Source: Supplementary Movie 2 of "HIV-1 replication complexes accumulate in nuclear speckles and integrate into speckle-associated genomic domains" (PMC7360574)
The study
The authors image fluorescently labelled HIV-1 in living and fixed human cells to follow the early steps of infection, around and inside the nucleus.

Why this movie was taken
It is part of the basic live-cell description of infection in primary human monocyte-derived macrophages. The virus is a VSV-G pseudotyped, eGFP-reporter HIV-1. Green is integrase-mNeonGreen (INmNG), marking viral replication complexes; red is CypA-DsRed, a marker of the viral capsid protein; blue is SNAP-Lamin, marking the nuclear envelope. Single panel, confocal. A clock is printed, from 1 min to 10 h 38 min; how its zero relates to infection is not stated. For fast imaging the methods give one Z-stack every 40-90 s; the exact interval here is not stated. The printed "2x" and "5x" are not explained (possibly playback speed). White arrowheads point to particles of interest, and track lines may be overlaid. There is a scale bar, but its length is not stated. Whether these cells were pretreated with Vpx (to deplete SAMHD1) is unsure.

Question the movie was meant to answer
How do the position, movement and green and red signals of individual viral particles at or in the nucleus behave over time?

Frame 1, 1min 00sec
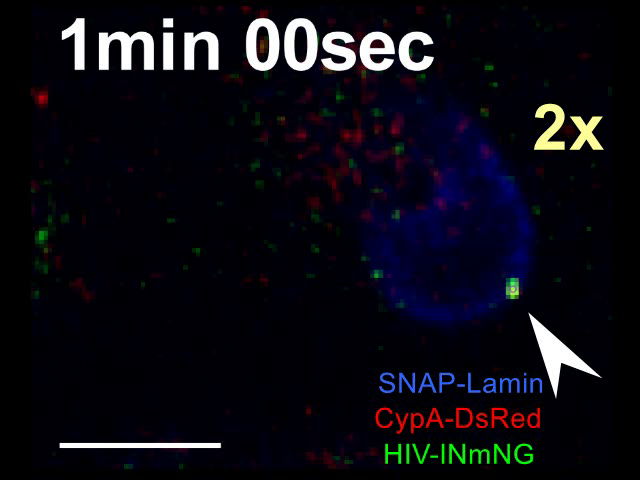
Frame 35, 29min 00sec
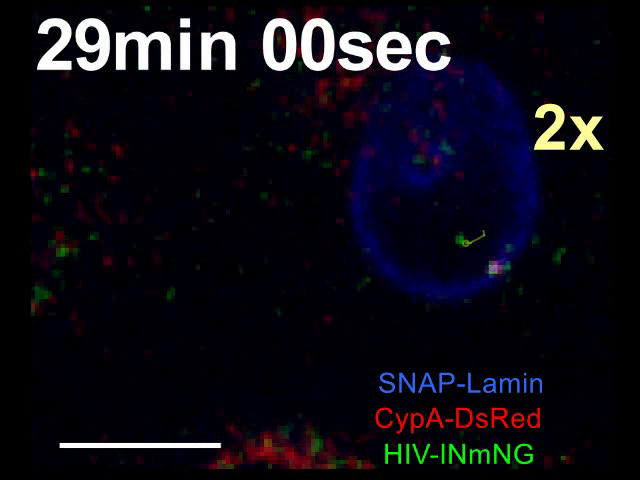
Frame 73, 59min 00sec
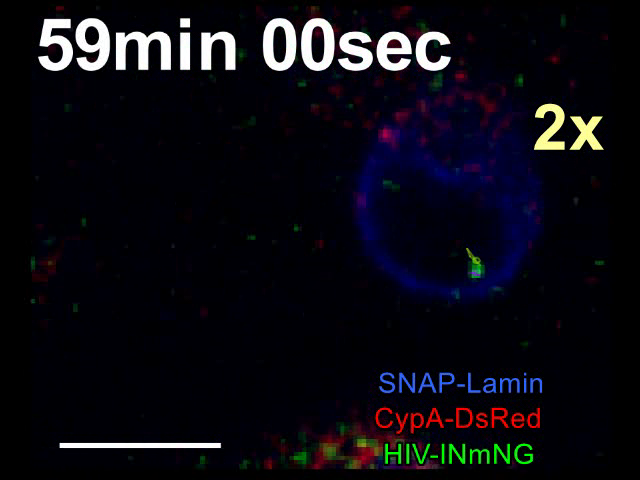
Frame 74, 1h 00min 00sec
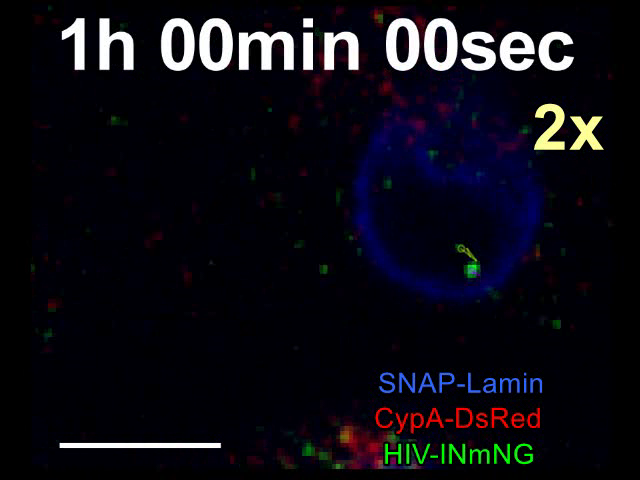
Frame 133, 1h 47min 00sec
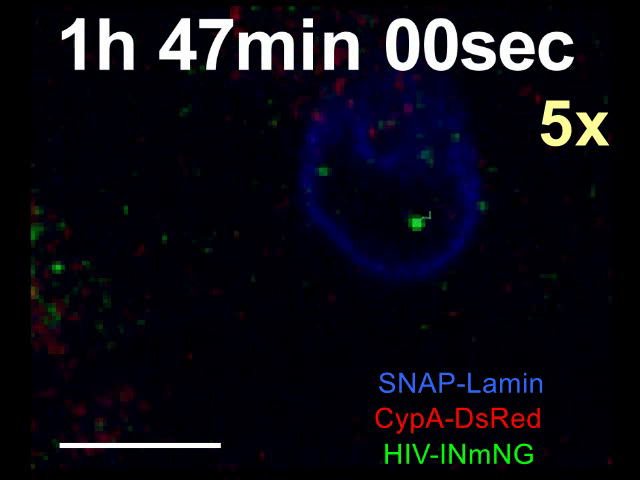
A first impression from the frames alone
CypA-DsRed is lost at the nuclear rim minutes before the complex appears inside. Seen: the complex sits on the lamina for about half an hour with fluctuating CypA-DsRed. The marker falls to background at about 32 to 33 min, while INmNG is back at the lamina at 36 min and inside by 37 to 38 min. Established: CypA-DsRed binds the capsid lattice, and other work links its loss at the rim to productive import. Inference: a capsid change at the pore may trigger or permit entry. Displacement of CypA by pore factors such as Nup358 would give the same trace without capsid loss. Particles elsewhere keep both markers afterwards, so general bleaching is unlikely.

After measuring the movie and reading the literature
Virus loses capsid marker while entering the nucleus
One HIV particle on the nuclear edge of a human macrophage lost most of a red capsid marker within a few minutes of moving into the nucleus, which is what the paper's authors made the movie to show.

HIV-1 carries its genome in a capsid shell, and where that shell opens is disputed. Here one viral complex, green for integrase and red for the capsid-binding reporter CypA-DsRed, sits on the lamina of a macrophage nucleus and then appears inside. The first reader saw the red marker vanish at the rim minutes before.

What limits the claim comes first. It rests on 1 of 1 particle. In frames 40-43, where red drops, green is weak too, and the particle already lies 7-10 pixels (about half a micrometre) inside the lamin ridge. Frame 44 has bright green and lamin under the particle, but its red of 28 is no lower than a reversible dip at frame 24. So no single frame proves loss before entry, and a loss that coincides with the first inward movement is not excluded. A red residue also remains, partly drawn by the track overlay.

What survives is the lasting loss. Red over frames 40, 41, 43 and 44 averages 12.5, below every one of 21 earlier four-frame windows (lowest 41.3). It never recovers: at equal green brightness red falls from a median of 68 to 15, 13 frames each. The red-to-green ratio does not decline beforehand, which argues against bleaching. The particle is clearly inside from about 37 min.

Supplementary Movie 1 shows the same order by eye and caption, but my trace there did not confirm it because the overlay adds red.

The source paper reports the event. The caption says uncoating, meaning loss of CDR, then transport. Supplementary Fig. 2a,b shows and plots this very particle, with CDR falling to about 20% while integrase stays near 80%. The text says this order was consistent in trackable imports. A sister paper reports it in 111 of 111 productive imports.

The cause is untested here. The source authors read the loss as uncoating. The same laboratory later found no detectable loss of directly labelled capsid on import and suggested Nup358 or other nucleoporins displace CypA-DsRed, which is the first reader's own alternative. I infer displacement or stripping is likelier (about 65%) than large capsid loss (about 30%). A direct capsid label or a Nup358 Cyp-domain mutant would decide; neither is in these files.

Verdict: a real event that the movie was made to show, described and plotted by its authors, with its ambiguity already in print. Nothing new remains.

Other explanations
1. Large capsid loss at the pore, the source authors' reading. For: CypA-DsRed and capsid lost together in vitro (abstract). Against: direct capsid labels. About 30%. 2. Photobleaching. For: whole-field red is lower after frame 40 (confounded by captions and cytoplasm leaving view). Against: step, no earlier red/green decline, bright red spots later. About 3%. The first reader's control, particles elsewhere keeping both markers, was weak: few double spots at frames 40-86. 3. Focus or tracking. For: green dips at frames 40-43, earlier reversible red dips at 23-24. Against: no recovery later when green is bright. About 4%. 4. A red-positive particle leaves and a green-only one remains. Not excluded at about 1 min sampling; about 3%.

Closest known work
Nearest, opened: PMC7360574, the source (same particle, same statement). Next, opened (passages): PMC7693591, same marker in macrophages and TZM-bl; 111 of 111 productive imports lost CDR after docking, cores that kept CDR did not enter, all tracked macrophage imports lost CDR at the envelope; differs only in the integrase tag. PMC10832047, opened (passages): CDR lost about 20 min before entry, while direct capsid label and core content enter without detectable loss; suggests displacement by Nup358, the first reader's alternative. PMC9426931, opened (passages): cyclosporin displaces surface CDR from cores, and integrase becomes accessible at the pore before import; no CDR trace at docking found in the passages read. PMC11980554, opened (passages): CypA regulates capsid-CPSF6 binding and import; does not test this. Abstracts only: PMC4913920 (introduced CypA-DsRed), PMC3234246 and PMC3750474 (Nup358 Cyp domain binds capsid), PMC8483370 (capsid remodelling at the pore). Left as new: nothing.

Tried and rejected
Brightness reading without overlay suppression mixed in track lines; replaced. One tracker run printed nothing. Whole-field red was a poor bleaching control. Red/green of other green spots gave 15 mixed spots (median 0.30, upper quartile 2.4) and was not used. Movie 1 trace spoiled by overlay. I withdrew my earlier claim that frame 44 is decisive, after finding equal red at frame 24 and an inward offset of 6 px.

